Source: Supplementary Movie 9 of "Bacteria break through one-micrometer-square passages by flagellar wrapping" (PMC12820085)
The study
The authors examine how bacteria with polar flagella, including the stinkbug gut symbiont Caballeronia insecticola and related species of Burkholderia sensu lato and allied groups, move in open liquid and in very narrow passages, using fluorescence imaging, microfluidic channels, simulations and genetics.

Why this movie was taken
It compares flagellar filaments between related species in viscous liquid, in an ordinary chamber rather than narrow channels. Cells were stained with an amine-reactive fluorescent dye, which labels both cell body and flagellar filaments (greyscale, brighter means more dye signal), and suspended in medium with 0.5% methylcellulose. No mutants are mentioned. There are six labelled panels: top row C. insecticola, C. megalochromosomata, P. (Pandoraea) norimbergensis; bottom row B. (Burkholderia) anthina, B. anthina again, P. (Pandoraea) oxalativorans. Frames are 5 ms apart; the printed clock runs from 0.000 to 1.495 s. The whole image covers 35.1 µm × 31.2 µm.

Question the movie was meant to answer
What shape and position do the flagellar filaments take relative to the cell body as cells move, and does this differ between species?

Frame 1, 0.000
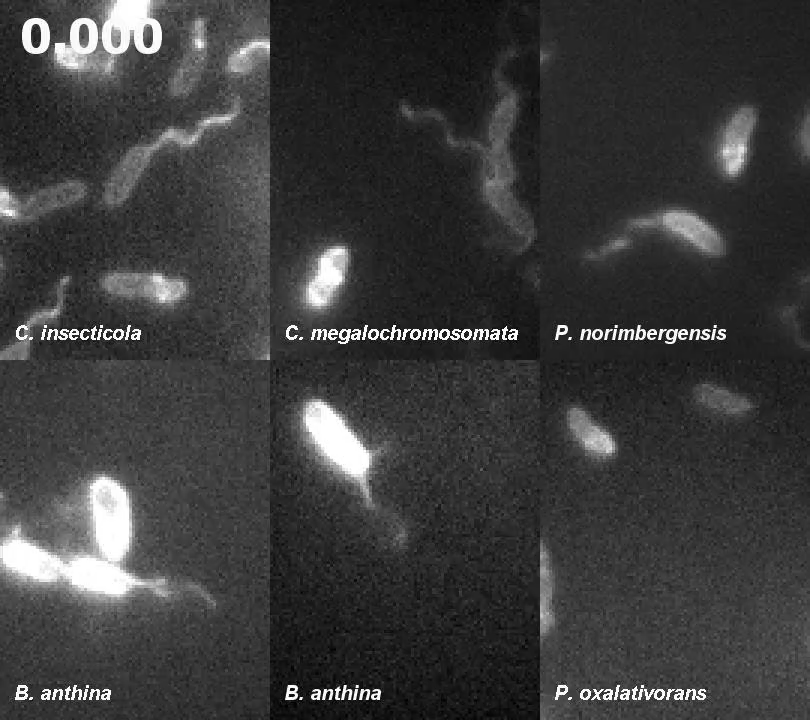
These bacteria swim by rotating helical flagellin filaments, each driven at its base by an ion-powered motor in the cell envelope and joined to it by a flexible hook. With filaments at one pole, a cell can be pushed with the helix trailing or pulled with it leading. In other polar flagellates, a change in rotation under high load can buckle the filament base and coil the helix back around the body, so that the cell advances like a screw. Methylcellulose raises that load, and the movie asks which of these related species adopt which arrangement.

Both arrangements seem to be present already. One C. insecticola cell extends a wavy filament, probably a bundle, about 4 µm from one pole, while a neighbour carries bright oblique bands over one half of its body, as expected if filaments are wrapped there. The compact C. megalochromosomata cell has similar bands, while a wavy filament extends from the fainter bodies nearby. P. norimbergensis includes one cell with an extended tail and another with a brighter, patterned end. B. anthina filaments project from a pole, splayed into at least two strands in the second panel. P. oxalativorans shows no resolvable filaments yet; they may be wrapped, dim or out of focus. Swimming direction and rotation cannot be read from one frame.

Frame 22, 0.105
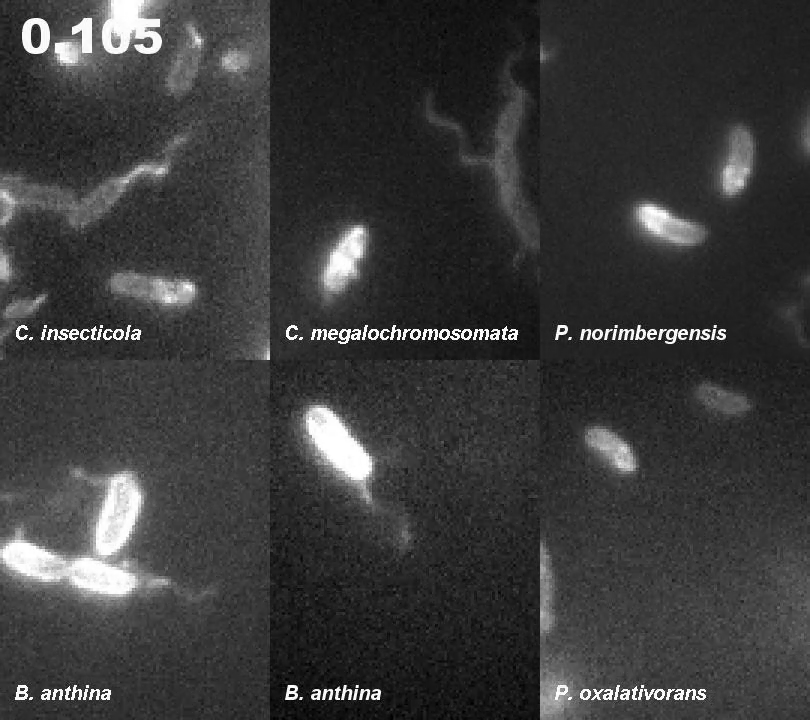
A P. norimbergensis cell changes propulsion mode: its extended filament shortens and disappears within about 50 ms, leaving a bright cap at the same pole that then spreads along part of the body. The cell advances about 1 µm toward that pole, as expected if the filaments have folded back and wrapped. Probably the motor reversed and the loaded filament base buckled, though neither the sense of rotation nor torque is visible.

The other moving cells now show direction. The C. insecticola cell with the trailing helix moves about 1.6-1.9 µm away from it (15-18 µm/s), so it is being pushed. Its banded neighbour and the banded P. norimbergensis cell creep toward their bright ends, so wrapped cells lead with that pole. The compact C. megalochromosomata cell advances about 1 µm while its bands travel rearward along the body, as turning coils would. One P. oxalativorans cell advances similarly without a tail, and faint banding now favours wrapping.

B. anthina filaments remain extended. In the isolated cell the filament repeats its shape about every 0.1 s while bends move from its tip toward the body, which edges toward its filaments at about 2 µm/s: the turning helix probably pulls it. In the cluster, one body pivots as filaments flex.

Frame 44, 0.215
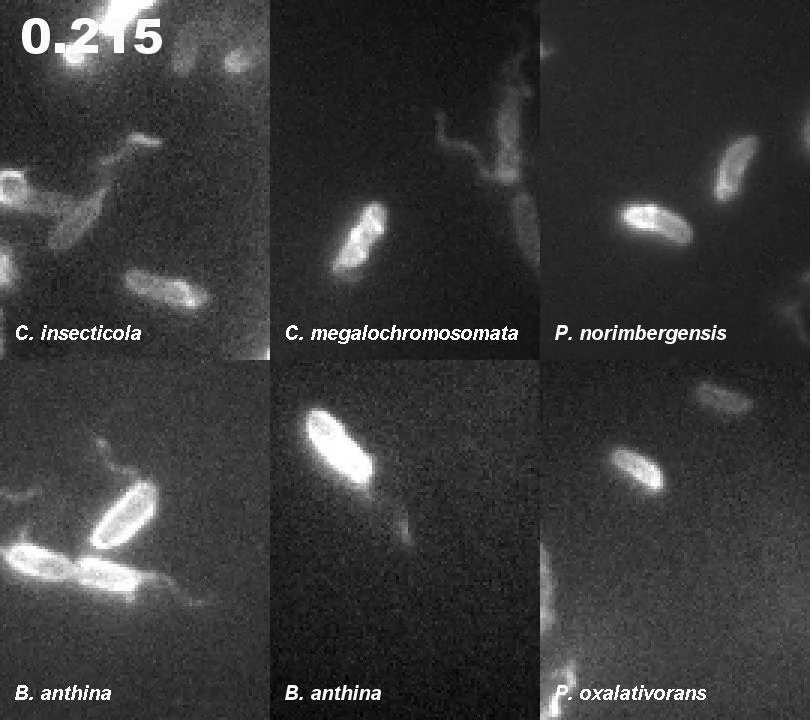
The wrapped cells keep swimming steadily, which supports wrapping as a sustained propulsive state. The compact C. megalochromosomata cell advances about 1.2 µm (near 10 µm/s) while oblique bands pass rearward along its body about 16 times per second, direct evidence that the coils turn as a screw would, although clockwise and counterclockwise cannot be told apart. The tailless P. oxalativorans cell covers about 1.5 µm. A second cell of this species crosses the edge of its panel, first out of focus and then with a wavy free filament, so it is probably being pushed and gives no support for wrapping. The banded C. insecticola cell and the newly wrapped P. norimbergensis cell still lead with their bright ends, at roughly 3-5 µm/s. The P. norimbergensis cell that was banded from the start loses its bands and turns with little advance; its filaments may have redistributed, or the cell rolled.

The pushed C. insecticola cell moves about 1.2 µm with its wavy filament still trailing, so wrapping is not obligatory at this viscosity. In C. megalochromosomata, the filament beside the faint bodies is still extended, as one of those bodies slides away.

The isolated B. anthina cell keeps edging toward its turning filament at about 2 µm/s. In the cluster, filaments change shape without wrapping and one body pivots.

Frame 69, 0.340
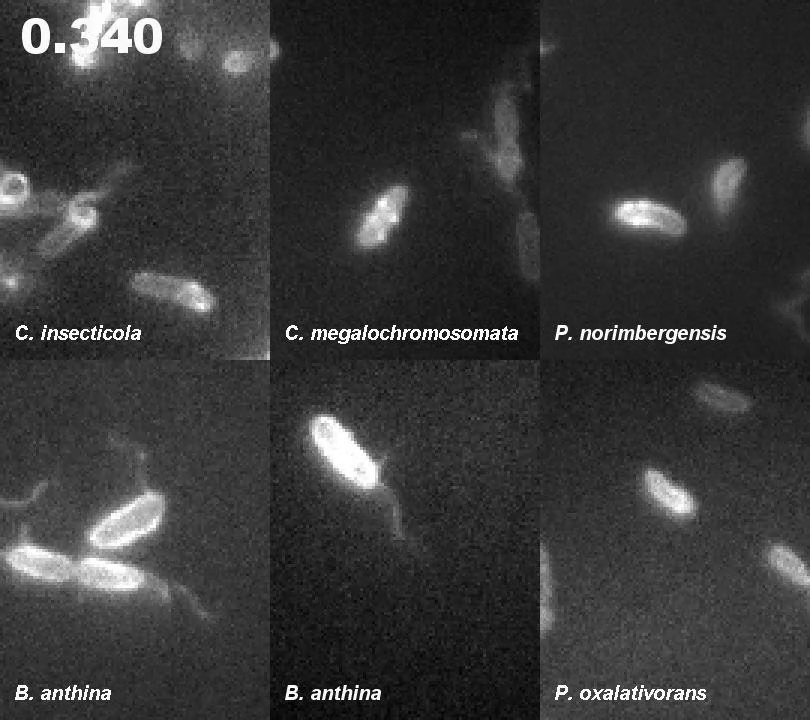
The pushed C. insecticola cell now begins to switch modes, showing an intermediate step of wrapping. It swims on for about 1 µm, then stalls near 0.28 s as the filament bends sharply where it leaves the pole. By 0.340 s the base has folded into a loop around that pole while the distal part still extends outward, and the body has shifted slightly back toward the flagellated end. Wrapping therefore seems to start at the base, probably after motor reversal under viscous load, although rotation sense is not visible.

Wrapped cells keep advancing: C. megalochromosomata covers about 1.3 µm, with coils now showing as bumps along its flanks, and the P. oxalativorans cell about 1.6 µm (roughly 13 µm/s). Another P. oxalativorans cell swims in, only partly in view, so its filaments cannot yet be placed. The newly wrapped P. norimbergensis cell only creeps, while the other member of that panel starts to fade out of focus.

B. anthina still does not wrap. The isolated cell goes on toward its turning filament at about 2 µm/s; in the cluster, filaments bend and separate into strands at the pole while one body pivots.

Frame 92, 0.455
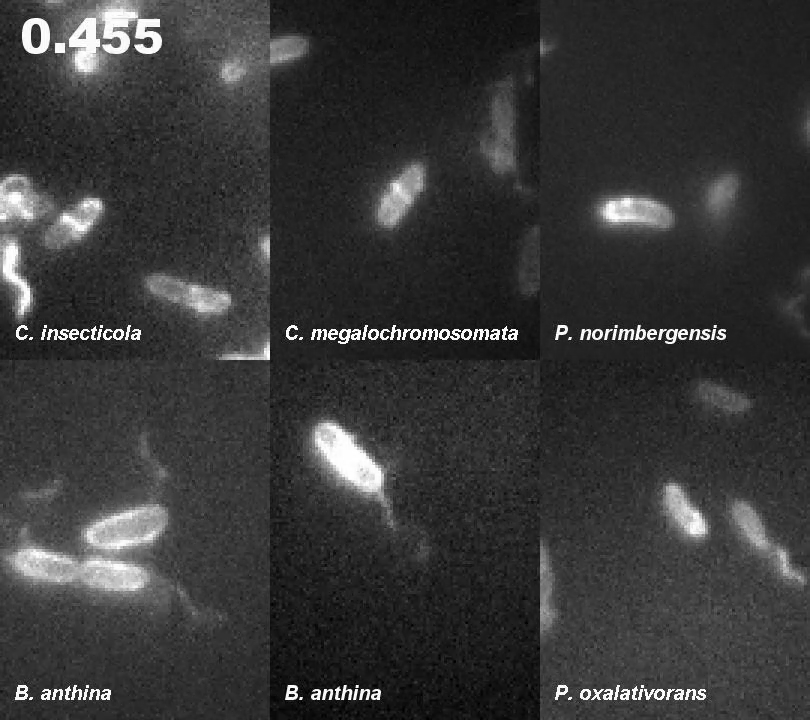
The C. insecticola cell that had begun to switch now completes wrapping and reverses. By 0.360 s its distal filament has been drawn in almost completely. The coils first crowd into a bright collar near the flagellated pole, then spread as oblique bands to about mid-body by 0.455 s. The cell moves roughly 0.5 µm with that pole leading, so the same filaments that pushed it now probably drive it as a screw. Folding takes a few tens of milliseconds, and the coils then spread more slowly, probably because rotation must feed filament along the body against viscous drag.

The incoming P. oxalativorans cell, now fully in view, trails a wavy filament and is pushed away from it at about 20 µm/s, so this species also swims in both modes. Its apparently wrapped neighbour advances about 1 µm, as does wrapped C. megalochromosomata, which shows a distinct mid-body band.

The isolated B. anthina cell is still drawn slowly toward its turning filament, while the clustered filaments flex without wrapping.

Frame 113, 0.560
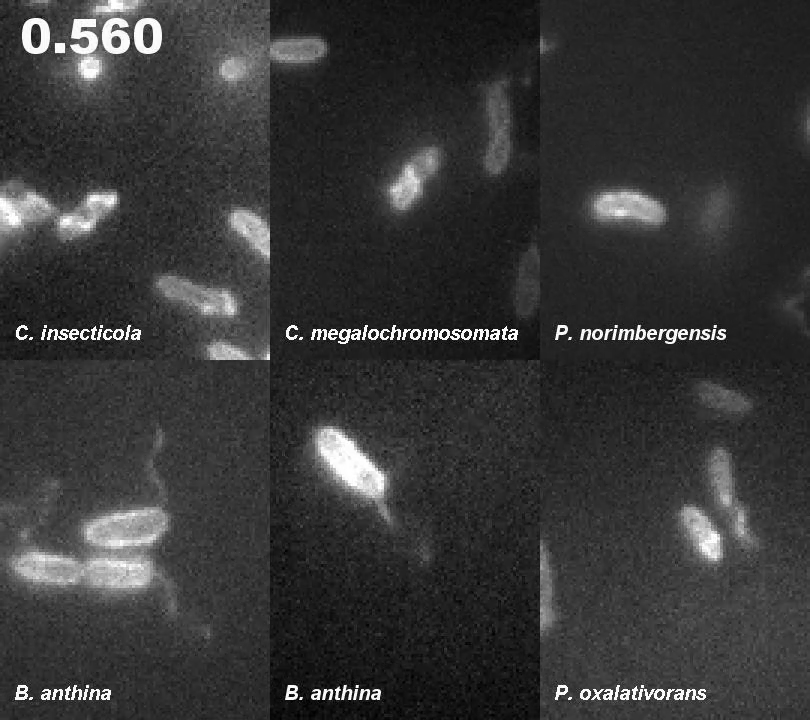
The newly wrapped C. insecticola cell now carries its filaments along nearly its whole length: the coils that had reached mid-body at 0.455 s extend to the rear by 0.560 s, and their bright oblique turns pass rearward along the body. The cell advances about 0.7 µm with the flagellated pole still leading (6-7 µm/s). The wrap therefore works as a turning screw around the body, although rotation sense is unresolved.

Two P. oxalativorans cells pass in opposite directions, giving a side-by-side comparison of the two modes. The pushed cell moves about 2.4 µm, its wavy filament trailing (roughly 23 µm/s), while the tailless, banded cell covers about 1.2 µm with its brighter end in front (11 µm/s). Wrapping may trade speed for another benefit, but two cells cannot establish that.

C. megalochromosomata advances about 0.8 µm; its coils now look brighter toward the rear, possibly because the front is tilting out of focus. The wrapped P. norimbergensis cell loses drive: its bands almost stop shifting after about 0.5 s, and it gains only 0.3 µm, as expected if its motors pause. The isolated B. anthina cell still edges toward its turning filament; the clustered filaments flex without wrapping.

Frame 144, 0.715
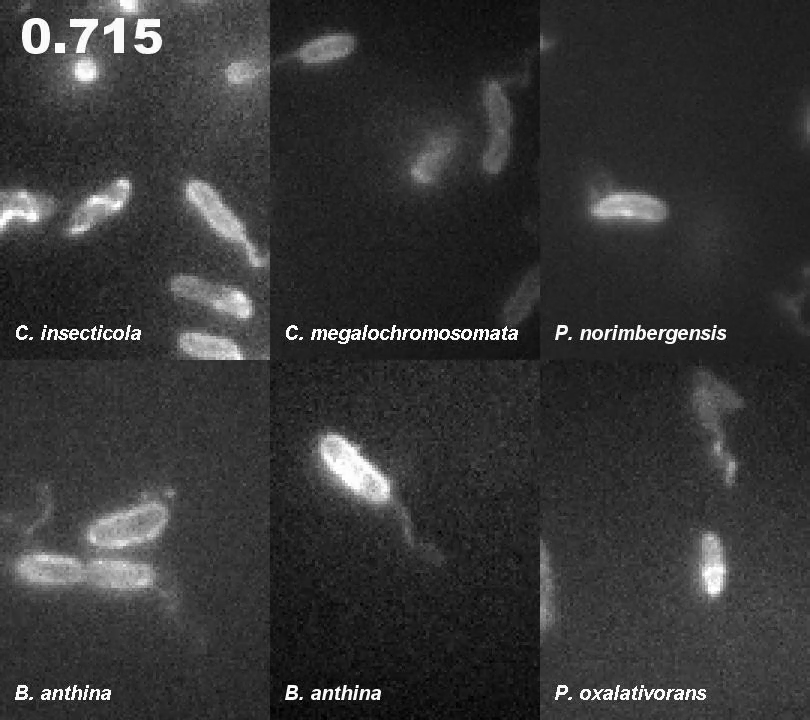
The same species can sustain either propulsive mode, and C. megalochromosomata now joins that group: a second cell moves about 1.3 µm (roughly 8 µm/s) with a thin filament emerging behind it, so it is being pushed, while its wrapped neighbour fades, probably by swimming out of focus. In C. insecticola, an incoming cell advances about 2.3 µm (15 µm/s), swinging its body axis before a trailing filament becomes visible. The two wrapped cells continue at about 5 µm/s, one with coils along nearly its whole length, the other mainly over its leading half. Full-length wrapping is therefore not needed for progress. Bands pass rearward about 30 times per second on the first and 60 on the second, perhaps because a longer wrap meets more drag.

P. oxalativorans repeats the speed contrast: the pushed cell makes roughly 20 µm/s, the wrapped one about 9 µm/s.

The wrapped P. norimbergensis cell stalls with its bands nearly still, and a faint loop appears at one pole, perhaps the start of unwrapping. One filament in the B. anthina cluster collapses to a short signal near its pole from about 0.640 s. Without bands or net swimming of that cell, tilting out of focus is likelier than wrapping. The isolated B. anthina cell is still drawn toward its turning filament at about 2 µm/s.

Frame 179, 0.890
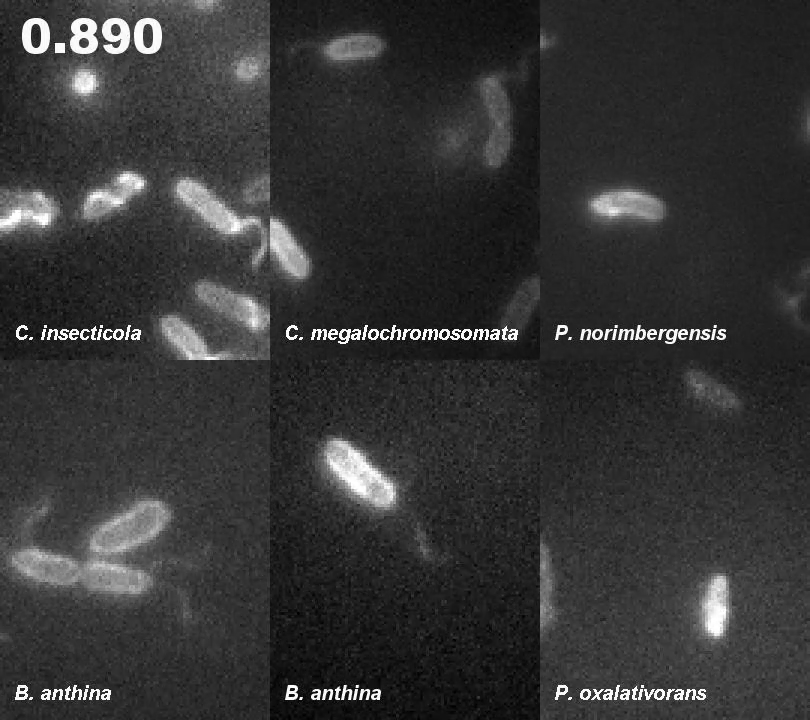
A pushed C. insecticola cell stalls and appears to enter the wrapping transition. It slows and stops by about 0.800 s as its body axis swings. Its filament then bends sharply at the pole, forming a hook by 0.890 s, as before the earlier wrapping event; basal buckling is again likely.

P. oxalativorans shows no such switch. Its fast pushed cell swims past a stationary neighbour and out of view at roughly 20 µm/s, with the trailing filament the last part to go by about 0.860 s. The dim body that remains is the neighbour, which has been in place, without a visible filament, from the start.

Already wrapped cells keep swimming: two C. insecticola cells at about 4-6 µm/s, and P. oxalativorans at about 10 µm/s. In C. megalochromosomata, the cell with a trailing filament makes about 7 µm/s, while an unbanded newcomer, probably pushed, moves near 20 µm/s.

The P. norimbergensis loop disappears by about 0.830 s without an extended tail, weakening the suggestion of unwrapping, and the cell stays stalled. The isolated B. anthina cell is still pulled slowly toward its turning filament; the clustered filaments flex without wrapping.

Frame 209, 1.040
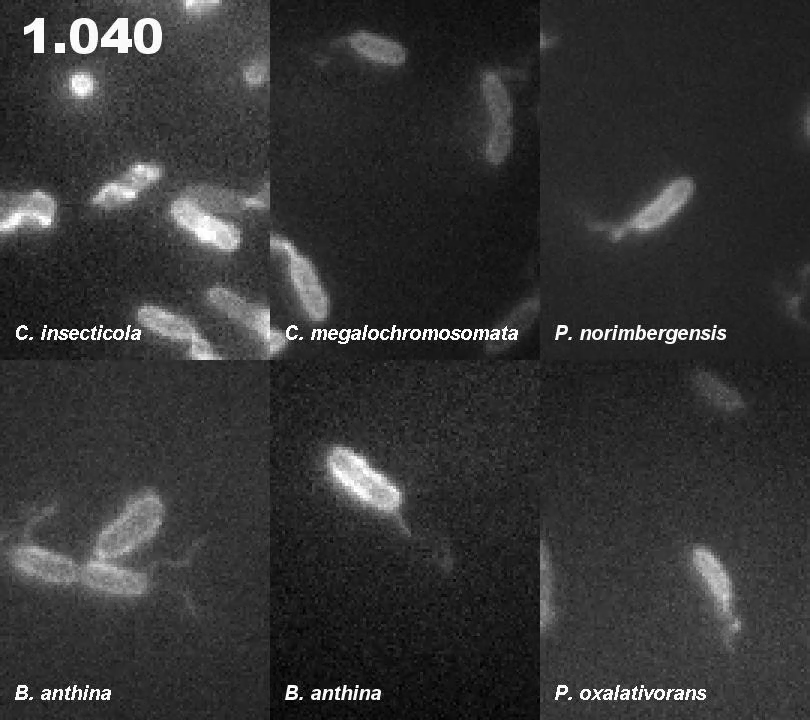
Wrapping proves reversible: both Pandoraea species now release their coils and switch back to pushing. In P. norimbergensis, a loop emerges from the bright pole by 0.940 s and opens into a tail by about 1.0 s. The cell, which had crept toward that pole and then stalled, reverses and covers about 1.3-1.5 µm in 0.1 s. The banded P. oxalativorans cell stalls, puts out filament from about 0.950 s, then moves about 1.2 µm away from it. Its body dims as the tail appears, as expected if dyed filaments leave the surface, though tilt may contribute. A second motor reversal probably drives this unwinding; in Pseudomonas putida, reversed rotation opens a growing loop near the hook before the bundle stretches out (PMC5711944). The loop seen earlier in P. norimbergensis may have been an aborted attempt.

The hooked C. insecticola filament wraps instead: a bright collar forms within 25 ms, then spreads over about the flagellated half of the body by 1.040 s, repeating the base-first sequence. The fast C. megalochromosomata newcomer reveals a trailing filament, confirming pushing. The isolated B. anthina cell is still drawn toward its turning filament, and the clustered filaments flex without wrapping.

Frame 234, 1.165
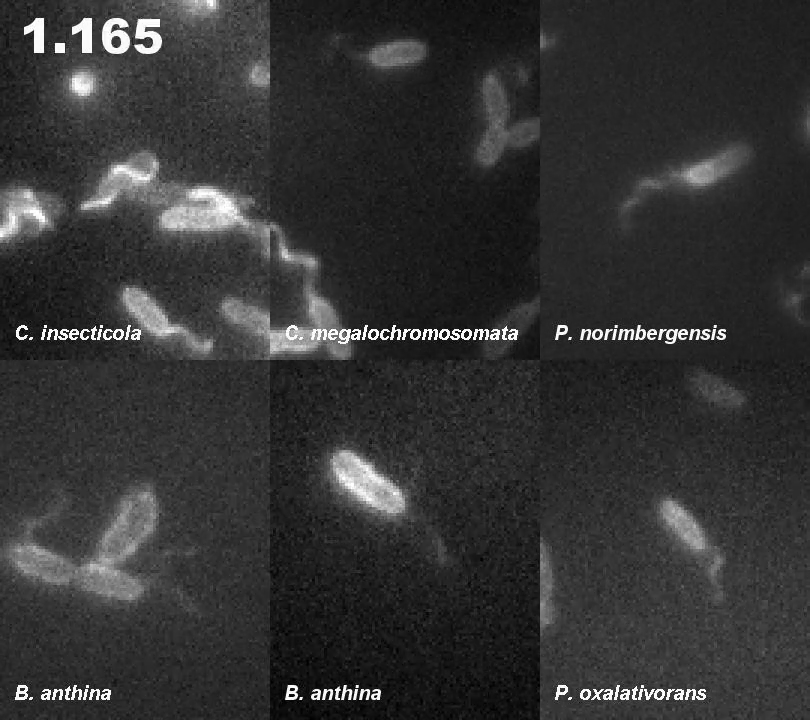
The two Pandoraea cells that unwound now swim much faster than when wrapped, giving the speed contrast within single cells rather than between neighbours. The P. norimbergensis tail lengthens into a wavy filament, probably a bundle, as the cell covers about 2.5 µm (20 µm/s), after only creeping while wrapped. The P. oxalativorans cell covers about 2.6 µm (21 µm/s), against roughly 10 µm/s before. An open helix probably gives more thrust here than coils turning close to the body. Wrapped Pseudomonas putida cells also swim more slowly than pushed ones, with slower motor rotation (PMC5711944).

C. megalochromosomata pushes at about 17-20 µm/s, its helical filament now visible for nearly 4 µm behind it. Another C. insecticola cell is pushed at about 9 µm/s.

The most recently wrapped C. insecticola cell releases its coils again. They gather at the flagellated pole and leave the body plain by about 1.13 s, and a filament trails from that pole soon after. The bright strip now along its flank follows the rear pole of a dim neighbour, which is swimming past with its own filament trailing. A nearby wrapped cell now has a free filament end projecting beyond its pole, perhaps early release or coils extending past the body.

The isolated B. anthina cell is still pulled slowly by its turning filament; clustered filaments flex without wrapping.

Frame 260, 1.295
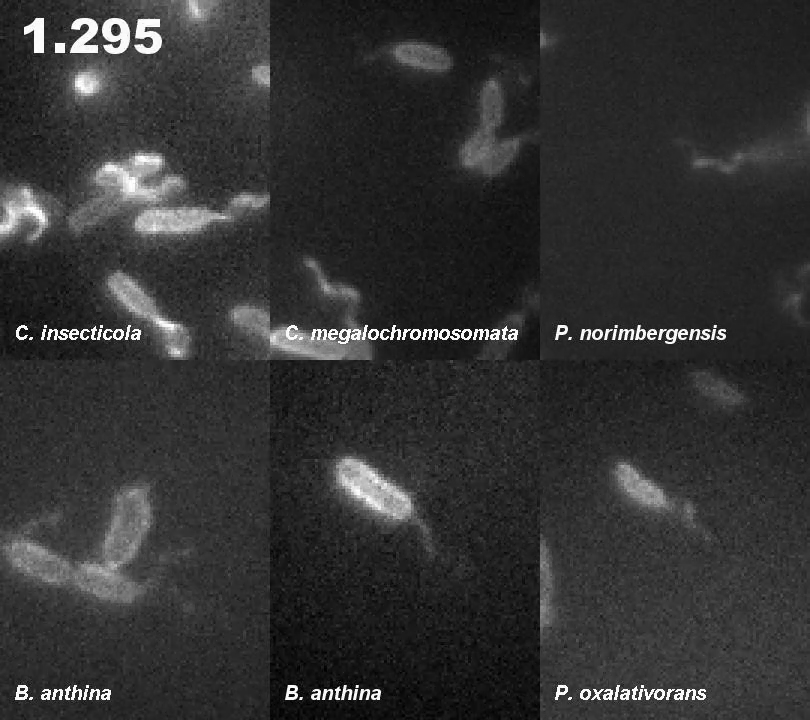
C. insecticola completes a full cycle in one cell. The body that shed its coils now moves about 1 µm (roughly 8 µm/s) with a filament trailing from the same pole that led while it was wrapped, so it is being pushed again only about 0.25 s after wrapping began. The bright strip beside it slides along its flank and away with the dim neighbour, staying attached to that cell's rear pole. The neighbour is therefore a pushed cell passing between the others, with its trailing filament crossing them. The free filament end on the nearby wrapped cell disappears by about 1.230 s while the coils stay on the body, so early release looks unlikely. Another pushed cell gains only 0.7-0.8 µm as its filament bends sharply and loops near the pole, perhaps the start of basal buckling.

Pushing persists elsewhere: P. oxalativorans keeps about 19 µm/s. P. norimbergensis swims on while its body dims ahead of a still sharp filament, as expected if the cell tilts. The C. megalochromosomata cell with the long helix, still trailing, leaves the field at about 17 µm/s.

The isolated B. anthina cell is still drawn toward its turning filament at 2-3 µm/s; clustered filaments flex without wrapping.

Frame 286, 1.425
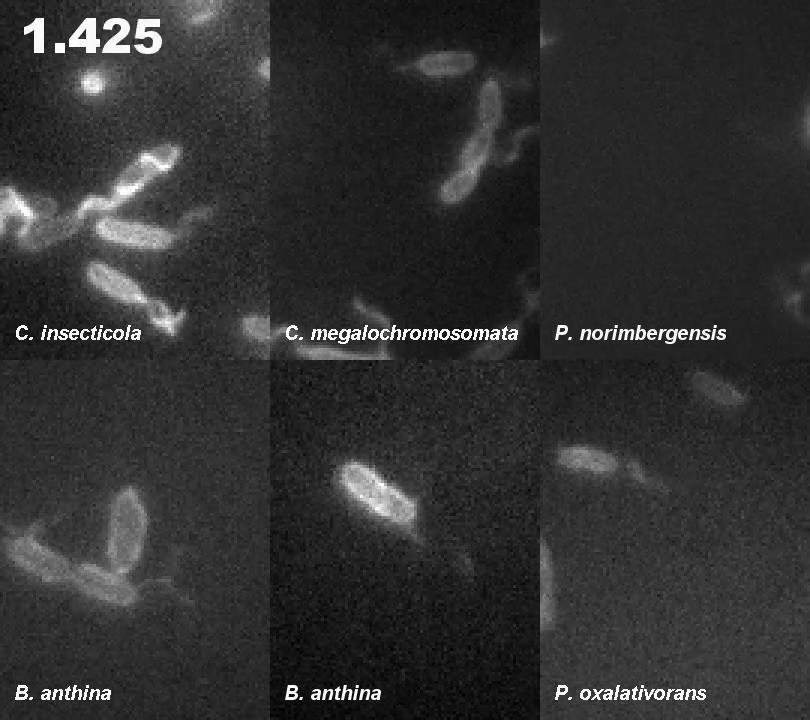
C. insecticola again holds both states side by side, now in crossing cells. The dim neighbour moves roughly 1.8 µm (near 14 µm/s) with its filament still trailing, and that filament drags past a cell that has stayed wrapped. As the two separate, the bright loops that overlapped at 1.295 s resolve into oblique bands along the wrapped body and a free filament running back from the dim neighbour's rear pole. By 1.425 s this filament happens to line up with one pole of the wrapped cell, so contact between them is possible. The wrapped cell makes little net progress, perhaps because of its neighbours.

The recently unwrapped cell is still pushed at 13-14 µm/s, its body swinging. The cell I suspected of buckling also keeps moving away from its tail, at about 6-9 µm/s; its loop opens and re-forms without a collar, so wrapping has not started.

P. oxalativorans swims on at 20 µm/s along a curving path, its tail trailing, and C. megalochromosomata pushes at about 8 µm/s. The P. norimbergensis tail leaves view. The isolated B. anthina cell still moves toward its turning filament at about 2 µm/s; clustered filaments flex and splay.

